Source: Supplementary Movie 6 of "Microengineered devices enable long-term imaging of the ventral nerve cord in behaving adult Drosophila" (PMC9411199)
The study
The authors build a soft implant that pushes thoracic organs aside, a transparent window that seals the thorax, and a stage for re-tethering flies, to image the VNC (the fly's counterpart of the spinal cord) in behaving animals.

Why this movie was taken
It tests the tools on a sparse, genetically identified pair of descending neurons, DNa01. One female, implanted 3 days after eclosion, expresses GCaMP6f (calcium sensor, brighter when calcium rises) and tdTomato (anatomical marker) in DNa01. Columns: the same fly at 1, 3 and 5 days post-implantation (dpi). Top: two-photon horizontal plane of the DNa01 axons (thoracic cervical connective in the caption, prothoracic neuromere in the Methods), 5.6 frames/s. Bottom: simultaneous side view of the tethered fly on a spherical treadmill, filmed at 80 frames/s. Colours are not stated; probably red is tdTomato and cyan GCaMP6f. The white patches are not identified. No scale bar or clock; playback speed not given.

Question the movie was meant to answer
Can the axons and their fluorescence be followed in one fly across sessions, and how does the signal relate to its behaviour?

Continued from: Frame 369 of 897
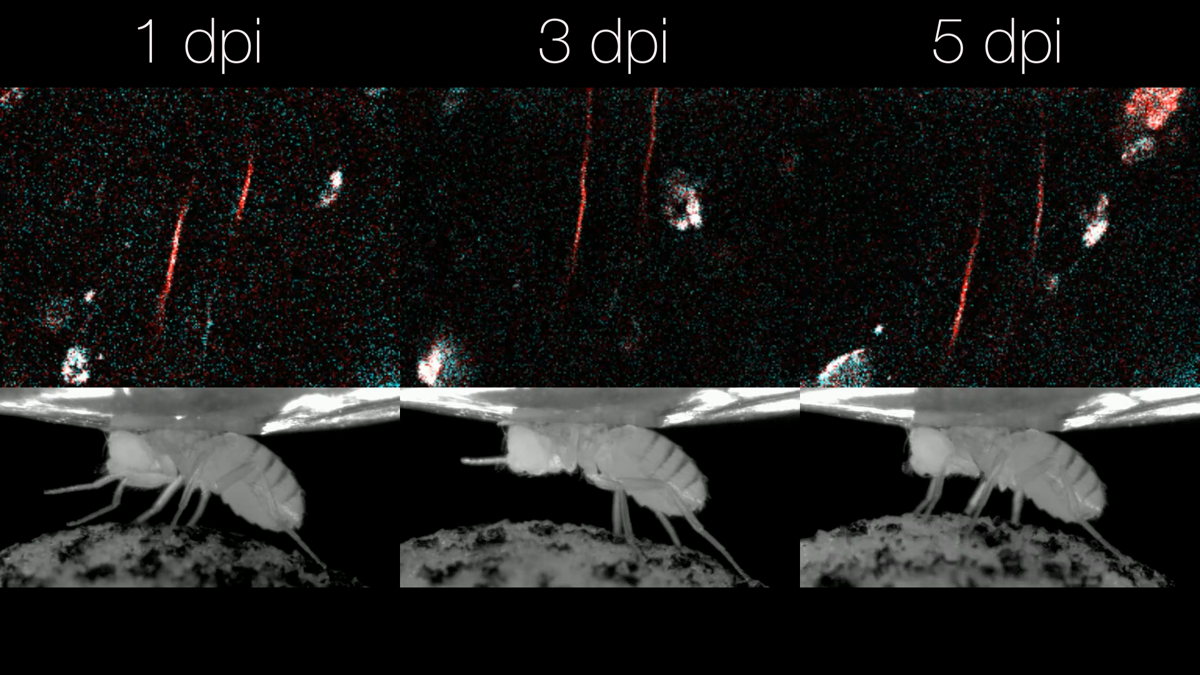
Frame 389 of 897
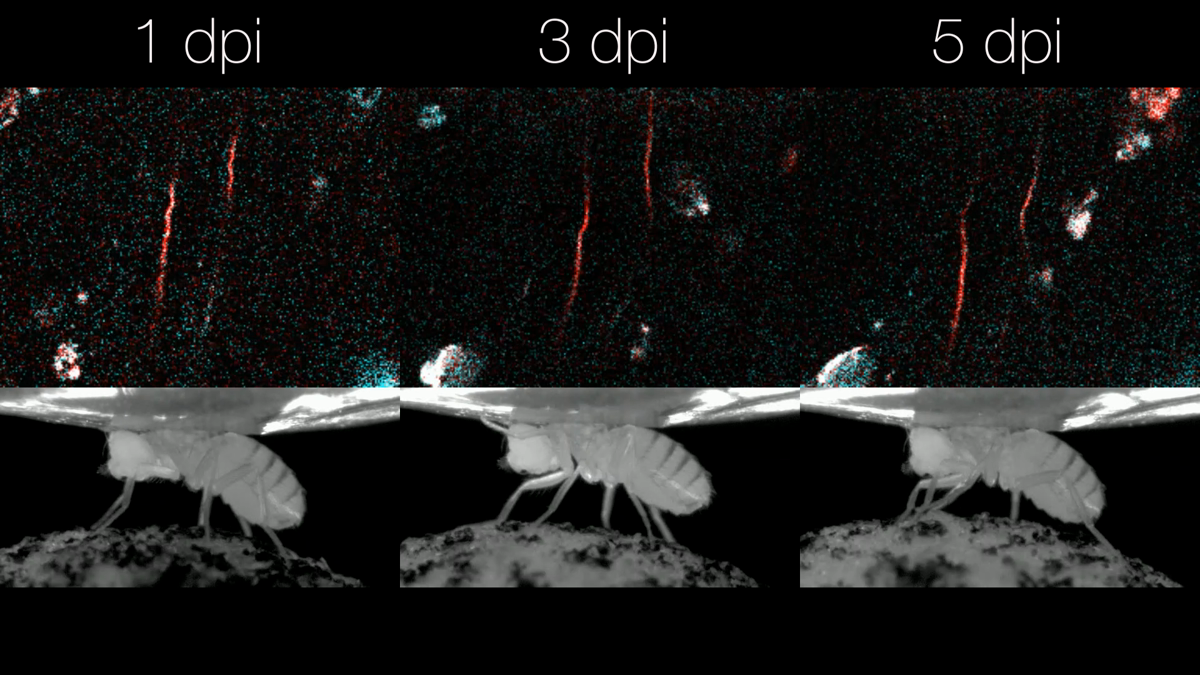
The 1 dpi fly starts walking again, and DNa01 responds at most weakly. As the ball begins to turn and the forelegs go from reaching to tucked, one axon gains a little GCaMP6f relative to tdTomato, and it is back to its usual level as they plant; its partner shows no comparable rise. The gain is barely outside this axon's normal flicker, and its fall coincides with the nearby bright patch leaving the plane, so it is not secure as a burst. Walking onset therefore need not bring the strong one-sided calcium seen in earlier bouts, which would fit a command given only on some occasions.

At 3 dpi, both axons stay tdTomato-dominated while the forelegs go from extended to planted and one leg then lifts beside the head. One axon dims and recovers as the cord shifts. At 5 dpi, the forelegs reach and replant without a clear burst, although the partner's modest GCaMP6f excess dips and returns, so weak activity on that side may be continuing.

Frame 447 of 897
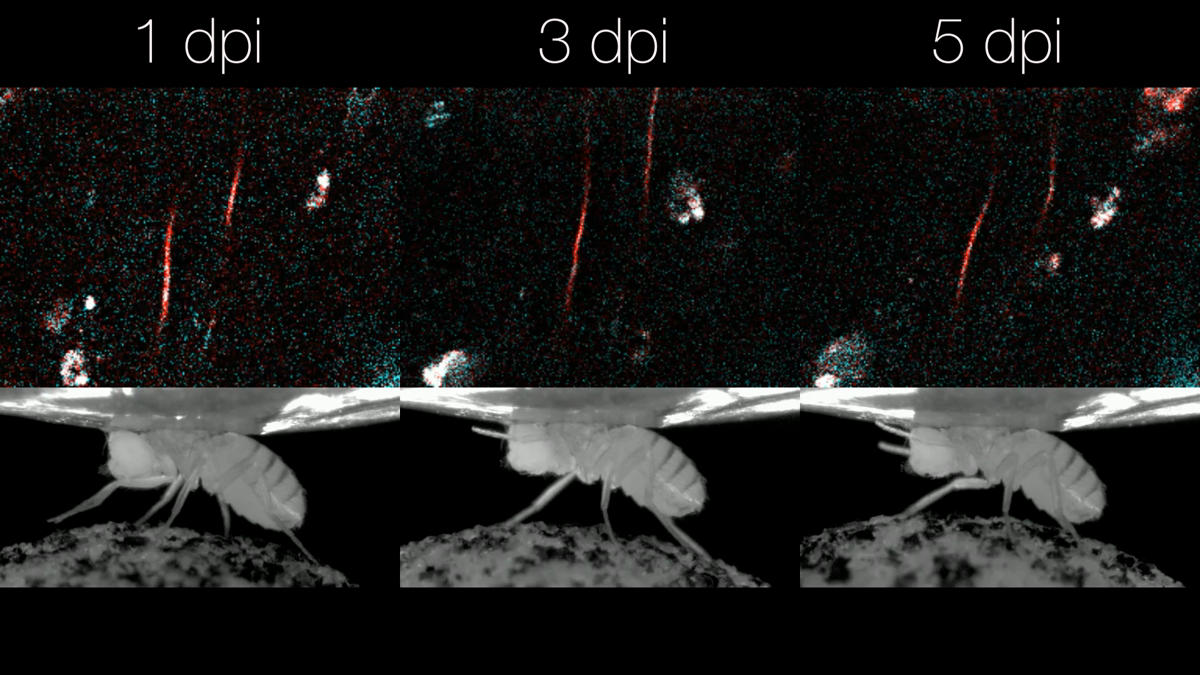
The two DNa01 neurons at 1 dpi probably fire one after the other while the fly walks. The ball is already turning when the first axon gains GCaMP6f, to nearly twice its usual level relative to tdTomato, and it then declines while walking continues. As it fades, the partner rises more weakly and falls again before the ball stops. tdTomato stays strong in both, and nearby patches enter and leave the plane without matching these rises, so focus explains them poorly. The change of side within one bout repeats what an earlier bout showed and suits left and right drive given in turn.

At 3 dpi both axons stay low wherever they can be read. The partner repeatedly dims or fades and returns as the patch beside it swells and shrinks, while the hooked patch does the opposite, with a foreleg raised at some times and the forelegs down at others. Foreleg height alone therefore does not set the cord's tilt, which weakens my earlier association; other leg, neck or body muscles may contribute. At 5 dpi, one axon stays low through repeated foreleg lifts, while its partner keeps a modest GCaMP6f excess for most of the interval.

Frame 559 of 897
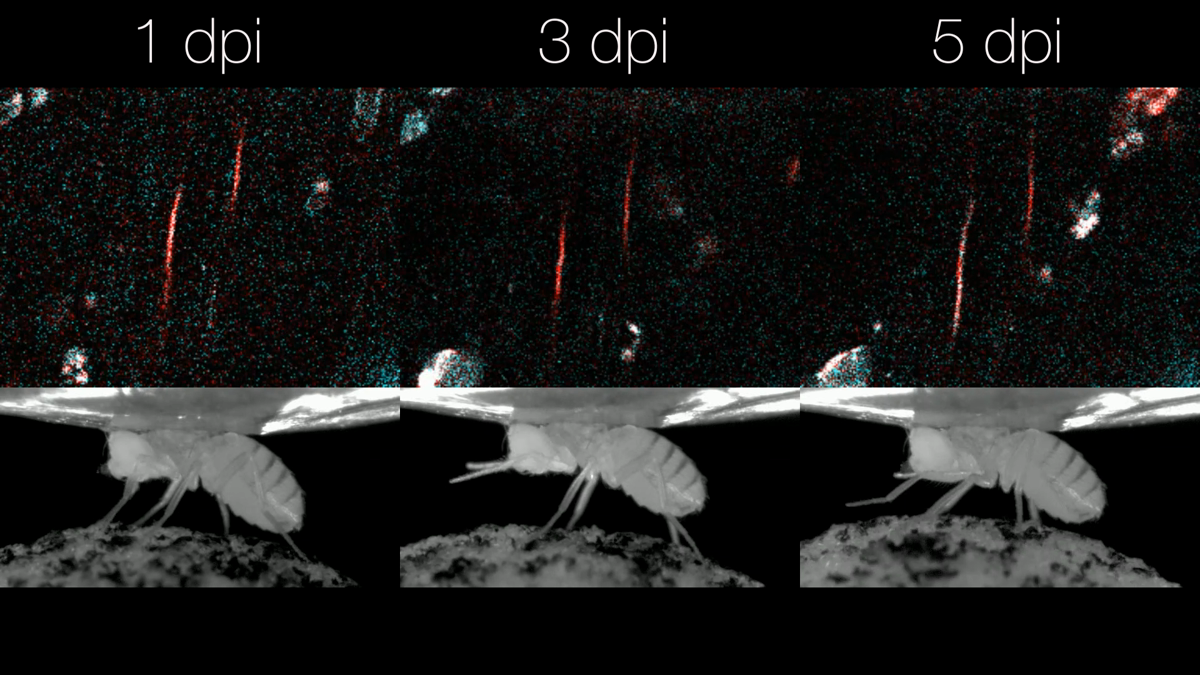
One DNa01 neuron at 5 dpi now fires its clearest burst of that session. As the forelegs go from reaching ahead of the head to lowered, and with the ball turning, its axon goes from tdTomato-dominated to rich in GCaMP6f, about doubling its ratio, and stays raised as a foreleg extends again. The neighbouring patches change little across the rise, so a real calcium increase is much likelier than a focus shift. The partner, modestly raised for the first part of the interval, drops to low before this burst and stays there, so activity has moved to the other side. Several reaches just before brought no such rise, which fits an intermittent one-sided command, possibly steering, rather than a signal for each step. It also shows that the axon still reports calcium five days after implantation.

At 3 dpi, both axons stay mostly low as the forelegs extend, tuck, plant and lift again, while the cord shifts and briefly kinks them; one looks slightly richer for a moment. At 1 dpi, the fly goes from reaching with its other legs planted to standing motionless, and neither axon bursts, as expected if DNa01 calcium belongs to walking.

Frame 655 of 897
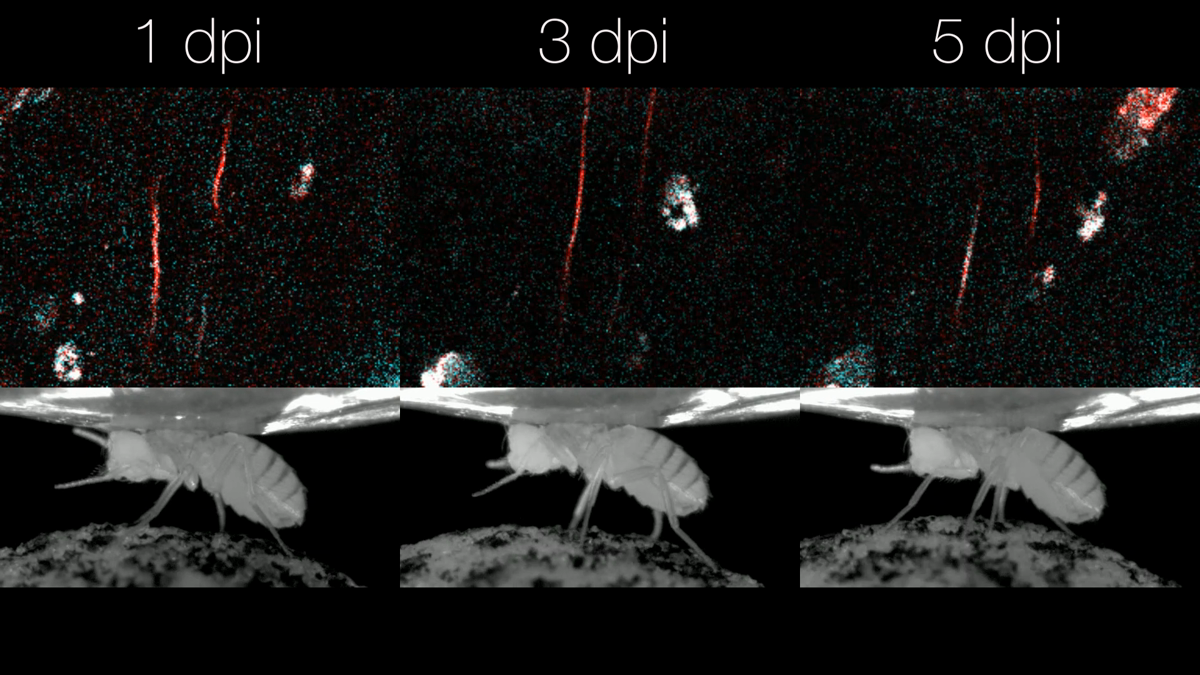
The DNa01 neuron that fired at 5 dpi quiets as the fly stops walking, and its axon clears calcium while the forelegs are still moving. GCaMP6f stays high relative to tdTomato while the ball turns, falls to its usual level over several images as the ball comes to rest, and remains low while the forelegs lift and lower above planted middle and hind legs. The partner stays low and neighbouring tissue changes little during the fall, so this completes a one-sided burst of about two seconds, probably as spiking ceases and pumps remove calcium. At the end, as the ball starts to turn again, the same axon regains GCaMP6f within one image. A second burst, timed to walking onset, is likely, although the axon is slightly dimmer in tdTomato and it has only just appeared.

At 3 dpi, the forelegs go from beside the head to close together beneath it, then forward again, which revives the grooming possibility. Both axons stay tdTomato-dominated while readable, though the partner fades as the cord tilts again. At 1 dpi, the fly goes from standing to lifting its forelegs with only a brief jerk of the ball; one axon is slightly raised around that time and then returns to its usual level, so raising the legs again needs no strong DNa01 activity.

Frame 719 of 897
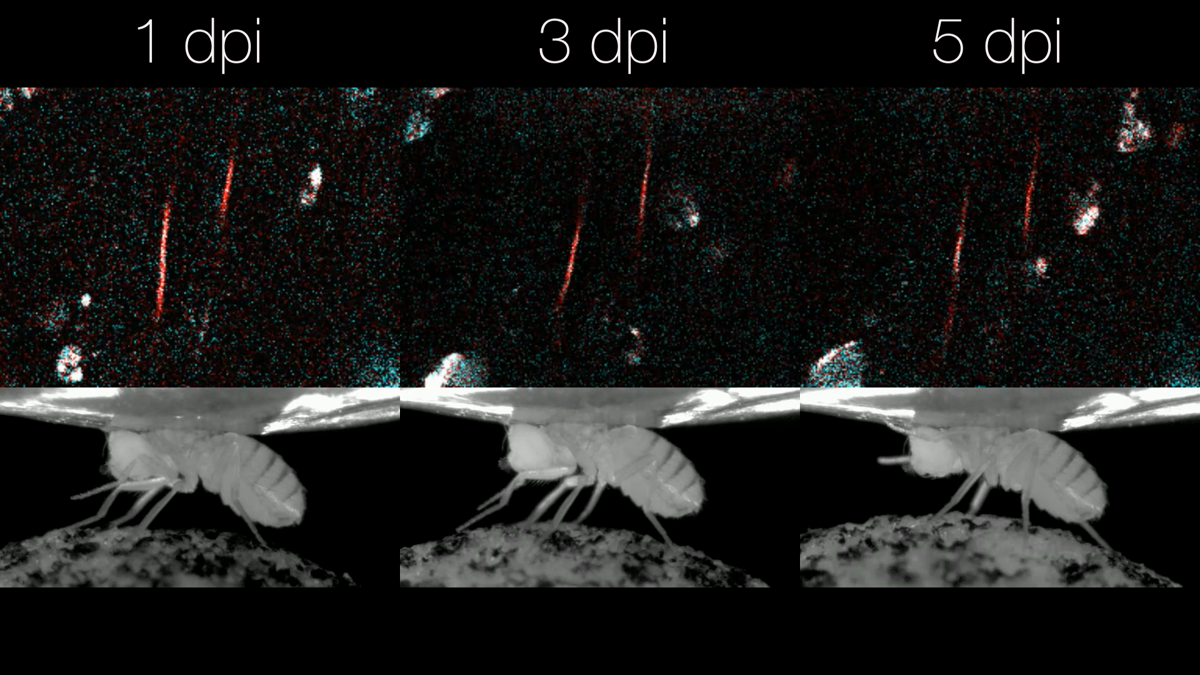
The DNa01 neuron at 5 dpi does fire a second burst, then quiets again while the fly keeps stepping. Its axon becomes even richer in GCaMP6f as its tdTomato brightens again, so the earlier dimming does not explain the rise. Calcium then falls as the forelegs reach and plant with the ball still turning, and the partner stays low. Walking is thus not enough to keep this neuron active, which favours an intermittent brain command over a signal for each leg cycle. Later, as a hindleg stretches back and a foreleg reaches, the axon rises a third time, more weakly, with tdTomato strong. It is falling again by the end, when the tdTomato-rich body has largely left the plane.

At 3 dpi, the cord tilts back early: the partner returns, the patch beside it shrinks, and both axons stay largely tdTomato-dominated through foreleg lifting, reaching and planting. At 1 dpi, both axons shift and return while the forelegs reach above a nearly still ball; one has gained a trace of GCaMP6f as the ball starts to turn, too recent to call firing.

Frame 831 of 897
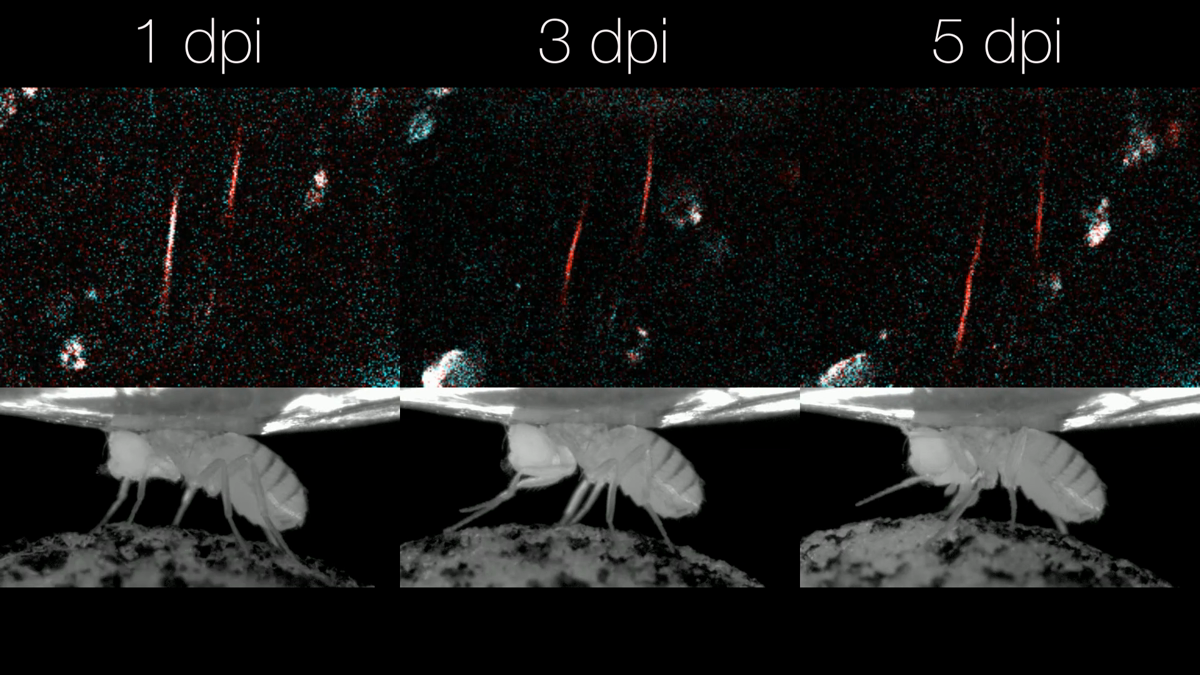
One DNa01 neuron at 1 dpi fires its strongest burst of this session as the fly walks. After small fluctuations, its axon gains GCaMP6f over about a second of continuous ball turning until the two sensors are nearly equal, more than twice its usual ratio, and is already declining by the end. The axon kinks and straightens during the rise, but the high ratio outlasts the kink and tdTomato stays in view, so cord movement is a poor explanation. The partner also becomes modestly richer than its standing level, so both sides are probably engaged, one much more than the other. The forelegs are caught both reaching and planted while calcium is high, again arguing against a signal tied to reaching.

At 5 dpi, the weak third rise is over: that axon is tdTomato-dominated through repeated foreleg reaching, apart from a slight, lasting excess late in the interval, even as the tdTomato-rich body comes and goes. At 3 dpi, both axons kink and recover during foreleg lifts and reaches, and the cord tilts once more, dimming one axon and swelling the patch beside it, without a sustained calcium rise.

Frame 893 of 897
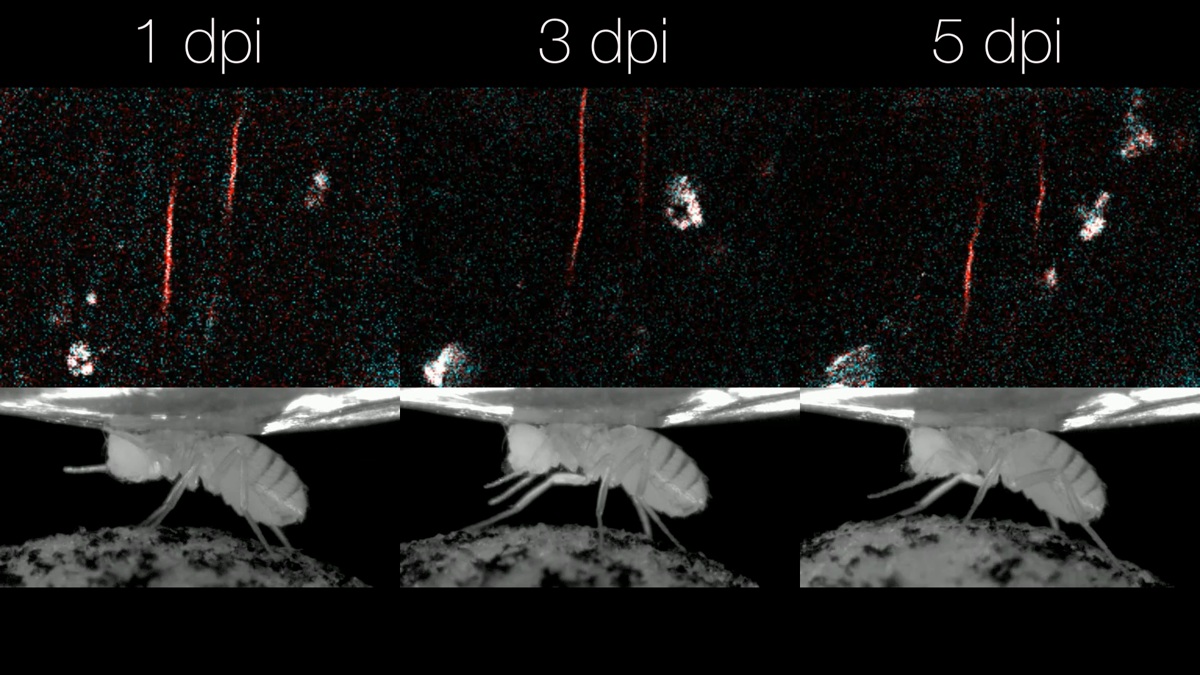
The DNa01 neuron that fired at 1 dpi stops while the fly keeps stepping, and its axon clears calcium. GCaMP6f is still raised as a foreleg first reaches ahead, then drops relative to tdTomato and stays low through further planting and reaching, with the ball still turning. The axon leaves much of the plane midway, but it is already tdTomato-dominated before that and remains so on returning, so the fall is probably real. Its partner keeps its modest excess until shortly before the end.

At 5 dpi, the axon that burst earlier fires again, briefly. The fly has been standing with only its forelegs moving; as the ball starts to turn, the axon's GCaMP6f doubles while its tdTomato stays near its earlier level, then falls within two or three images. This is the second burst of that neuron at the start of walking. At 3 dpi, the cord tilts again: one axon lengthens, its partner nearly fades and the patch beside it swells, without a clear calcium rise.

Both axons therefore remain traceable through 5 dpi. Their calcium is low when the fly stands or moves only its forelegs, and rises intermittently, mostly on one side, when it walks; whether the bursts steer the fly cannot be judged from the side.

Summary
The two DNa01 neurons carry brain commands down one axon each into the VNC. Spiking should raise axonal calcium and GCaMP6f, while tdTomato marks the axon regardless of activity. Both views refresh once per 5.36 movie frames; at 5.6 images/s, about 30 movie frames are one second and the movie spans about 30 s. Single steps are not resolved.

Both axons persist at 1, 3 and 5 dpi and mostly stay tdTomato-dominated (GCaMP6f/tdTomato about 0.3 to 0.4), so calcium is usually low. At 1 dpi one axon bursts at 109 to 145, as walking begins. In the next walking bout that axon rises at 257, its partner at 279, and it rises again at 305; later the partner bursts at 405, followed weakly by the first axon at 433, and the partner's strongest burst peaks at 819. At 3 dpi one axon rises at 29, 71, 167 and 257, then stays low. At 5 dpi one axon bursts at 533 to 591 and 649 to 665, more weakly at 309 and 713, and again at 877; its partner is modestly raised for much of 347 to 479.

Movement also displaces the cord: at 3 dpi one axon nearly vanishes at 193, is back at 215, and fades again at 893.

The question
Tracking is answered clearly for this one fly. Both axons are recognisable as a parallel pair in every session (frames 1, 321, 559 and 893), and axons lost from view return (193 to 215), so they left the plane rather than degenerated. Calcium bursts still occur at 5 dpi (555, 661, 877), although fluorescence cannot be read when an axon leaves focus.

The relation to behaviour is answered partly: strong calcium goes with walking, not with moving the forelegs. At 1 dpi the ball moves about half the time, yet it is moving in 25 of 27 images with a ratio above 0.5. Long spells of foreleg reaching on a still ball (155 to 240, 321 to 363) bring none. At 5 dpi calcium falls as the ball stops (591 to 607) and rises as it restarts (649, 877). Walking is not sufficient, since much of it passes without a burst, especially at 3 and 5 dpi, where the ball moves most of the time. Electrode recordings elsewhere show DNa01 hyperpolarised when the fly stops and predicting steering from its right-left difference (PMC12279373). Turn direction could not be recovered from this side view, so steering remains untested here.

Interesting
1. Alternating one-sided bursts: at 1 dpi the active side switches within a walking bout (257, 279, 305; then 405, 433). At 5 dpi a modest rise on one side ends before the other bursts (475, 539). This suggests separate left and right drive, perhaps for turning. I am fairly sure of the asymmetry, because tdTomato and bright neighbouring tissue do not change with it, and unsure of its cause. Test: regress each axon's ratio against ball yaw, and activate each neuron alone.

2. Recurrent cord tilt: at 3 dpi one axon fades as its partner lengthens, the patch beside it swells and the hooked patch shrinks, then this reverses, many times. The cord may move between preferred positions, pushed by leg, neck or gut muscles. I am confident of reversible displacement, not of its source. Test: fast volumetric imaging with muscle recordings and leg, neck and proboscis tracking.

3. A tdTomato-rich body beside the 5 dpi axons (215, 321, 559) moves in and out of plane. It could be off-target expression, autofluorescent tissue or a response to the implant. I am unsure. Test: image driver-only and unimplanted flies, then stain for haemocytes and glia.

